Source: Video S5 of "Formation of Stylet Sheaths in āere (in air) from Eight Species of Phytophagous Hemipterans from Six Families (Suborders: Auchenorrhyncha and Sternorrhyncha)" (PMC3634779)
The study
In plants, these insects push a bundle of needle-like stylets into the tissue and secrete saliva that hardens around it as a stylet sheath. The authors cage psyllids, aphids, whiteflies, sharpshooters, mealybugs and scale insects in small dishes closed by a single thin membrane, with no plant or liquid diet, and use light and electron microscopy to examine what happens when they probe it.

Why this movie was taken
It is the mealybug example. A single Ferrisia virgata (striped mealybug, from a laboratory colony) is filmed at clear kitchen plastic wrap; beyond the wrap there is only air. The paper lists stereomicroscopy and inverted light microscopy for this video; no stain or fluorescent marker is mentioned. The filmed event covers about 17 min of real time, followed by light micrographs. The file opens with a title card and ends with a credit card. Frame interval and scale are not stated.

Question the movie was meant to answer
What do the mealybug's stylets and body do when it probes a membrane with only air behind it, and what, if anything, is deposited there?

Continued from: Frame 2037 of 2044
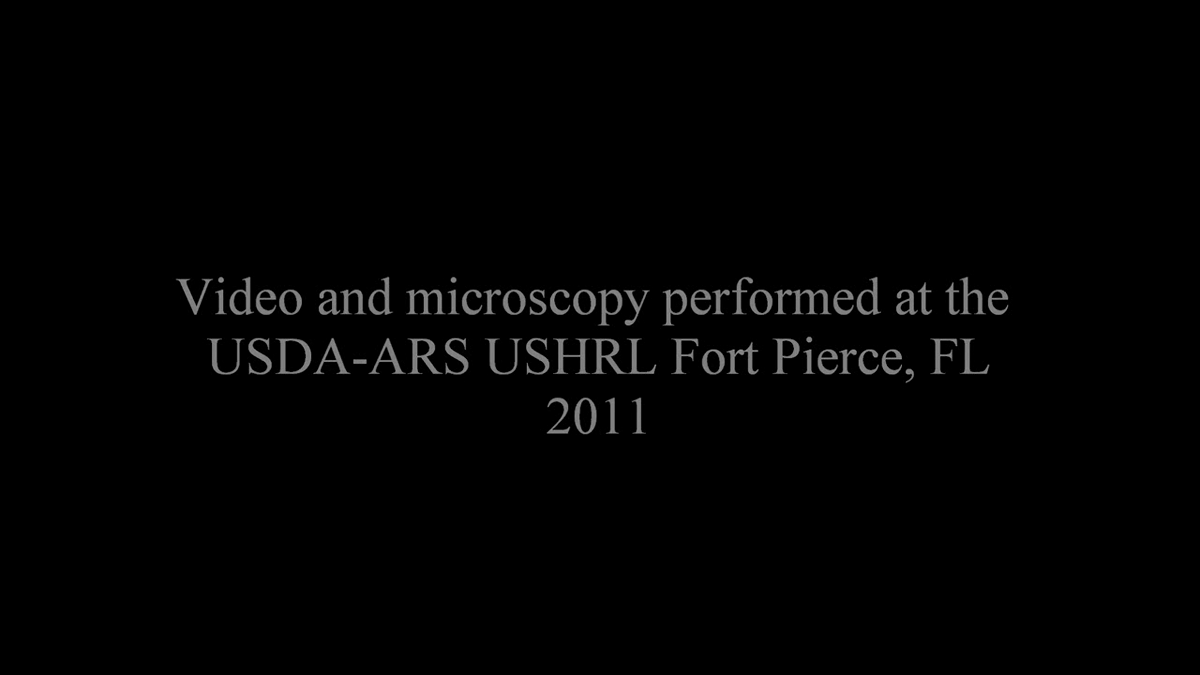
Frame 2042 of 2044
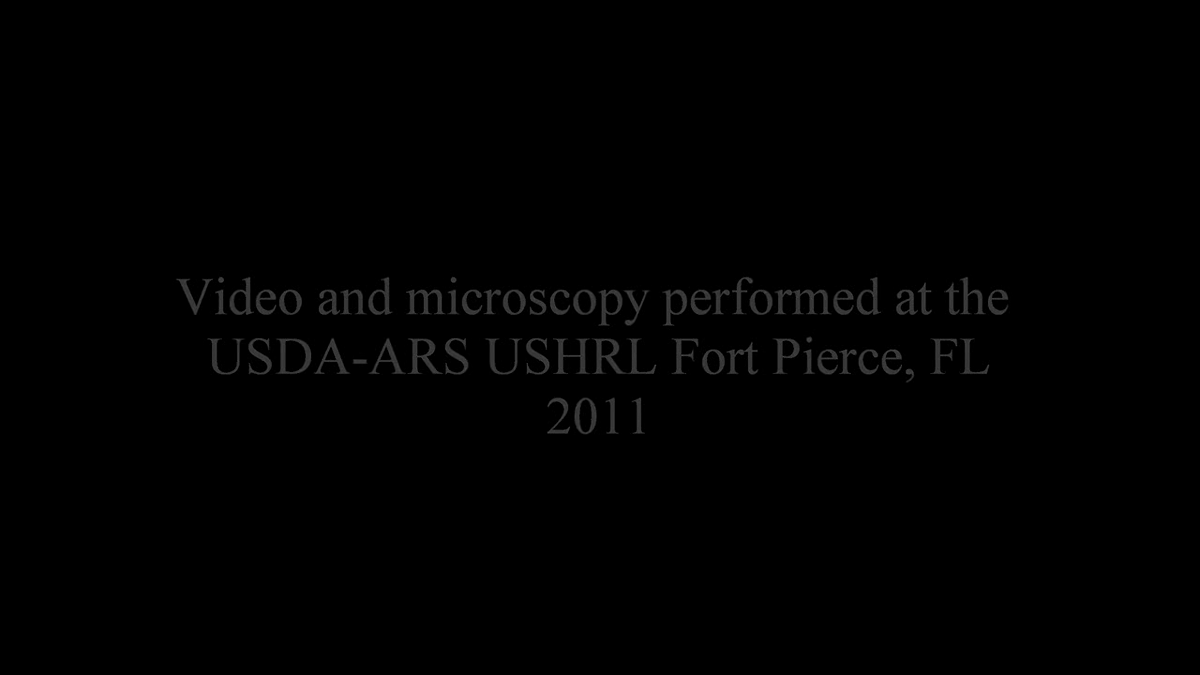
Neither the mealybug nor its sheath is visible as the closing credit fades almost to black, so these last frames add nothing about the saliva or the stylets.

The cause of the branching stays open. The sheath shows that plant tissue is not needed to make branches, so they could come from the insect's own motor program, but finding no sap could itself have prompted the mealybug to keep pulling back and re-aiming. Comparing branch number in sheaths made in air, in a sugar diet and in a plant would help separate a built-in probing rhythm from a response to failed searching. What this movie supports is narrower: a mealybug swung a stylet-bearing sheath in air, branched it, left it standing as a solid and moved away from it.

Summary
The mealybug probes with a bundle of stylets worked by muscles in its head and coated by gelling saliva. At 00:01:01 a short thread is barely resolved at the tip of its labium. By 00:03:36 the thread is longer and swings through 30–40 degrees about every 1.6 seconds, from a labium that hardly moves. Its tip is single at 00:03:45 and two-pronged at 00:06:16. Between 00:06:21 and 00:06:40 the swing shrinks to 10–15 degrees, and the tint that probably marks the stylets fades from the outer stem. Between 00:06:55 and 00:07:38 the forked piece is pushed aside at a new bend. The trunk meanwhile rocks and then swings toward the adjacent band. The film then skips about nine minutes. When the clock restarts, the sheath has several more branches and rocks about its base until 00:00:09. From 00:00:26 it is motionless; the body leans back and breaks away at 00:00:28, leaving it in place. Micrographs show a beaded solid about 135–140 µm long with six branches, set in air. The long threads at the body margin are probably wax.

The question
Largely answered. What is deposited is clear: a solid, branched, beaded sheath stands without plant tissue or liquid diet and stays put as the insect leaves (1662–1807). Its forked branch and the matching wax flecks around it tie the micrograph to the filmed sheath. The body keeps the labium nearly fixed while trunk and legs shift (422–1187). The stylets, inside their coat, swing rhythmically (309–1133), and the sheath forks first near its far end (by 541) and then nearer the wrap (by 1177), as expected if they retreat in steps and re-aim. Withdrawal itself is inferred from this order and from the fading tint. No stylet tip, single stroke or bead was resolved, and most growth fell in the cuts.

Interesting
1. The sheath swings about every 1.6 seconds, and the swing shrinks within about 20 seconds of clock time. Saliva may be stiffening around the stylets, or the stylets may be pulling back so that they move less of it; the fading tint favours some withdrawal. Sure of the damping, unsure of the cause. Film one sheath without cuts while recording stylet-muscle activity.

2. Beads are about 6 µm apart and number about 60, or one every 17 seconds if spread over the authors' 17 min. That is ten times slower than the swing, so a swing is not a bead. In aphids each bead is one drop of gel saliva [PMC3462764]. Moderately sure of the count, unsure of the timing, since deposition need not be steady. Record salivary-pump activity with a close view of the tip.

3. The first, forked branch bent sharply aside when the second junction appeared, yet kept its fork. A branch emptied of stylets may stay flexible at its base while its tip is set, letting the insect shove it out of the way. Fairly sure of the bend, less of its cause. Nudge branches of known age with a microneedle, with and without stylets inside.

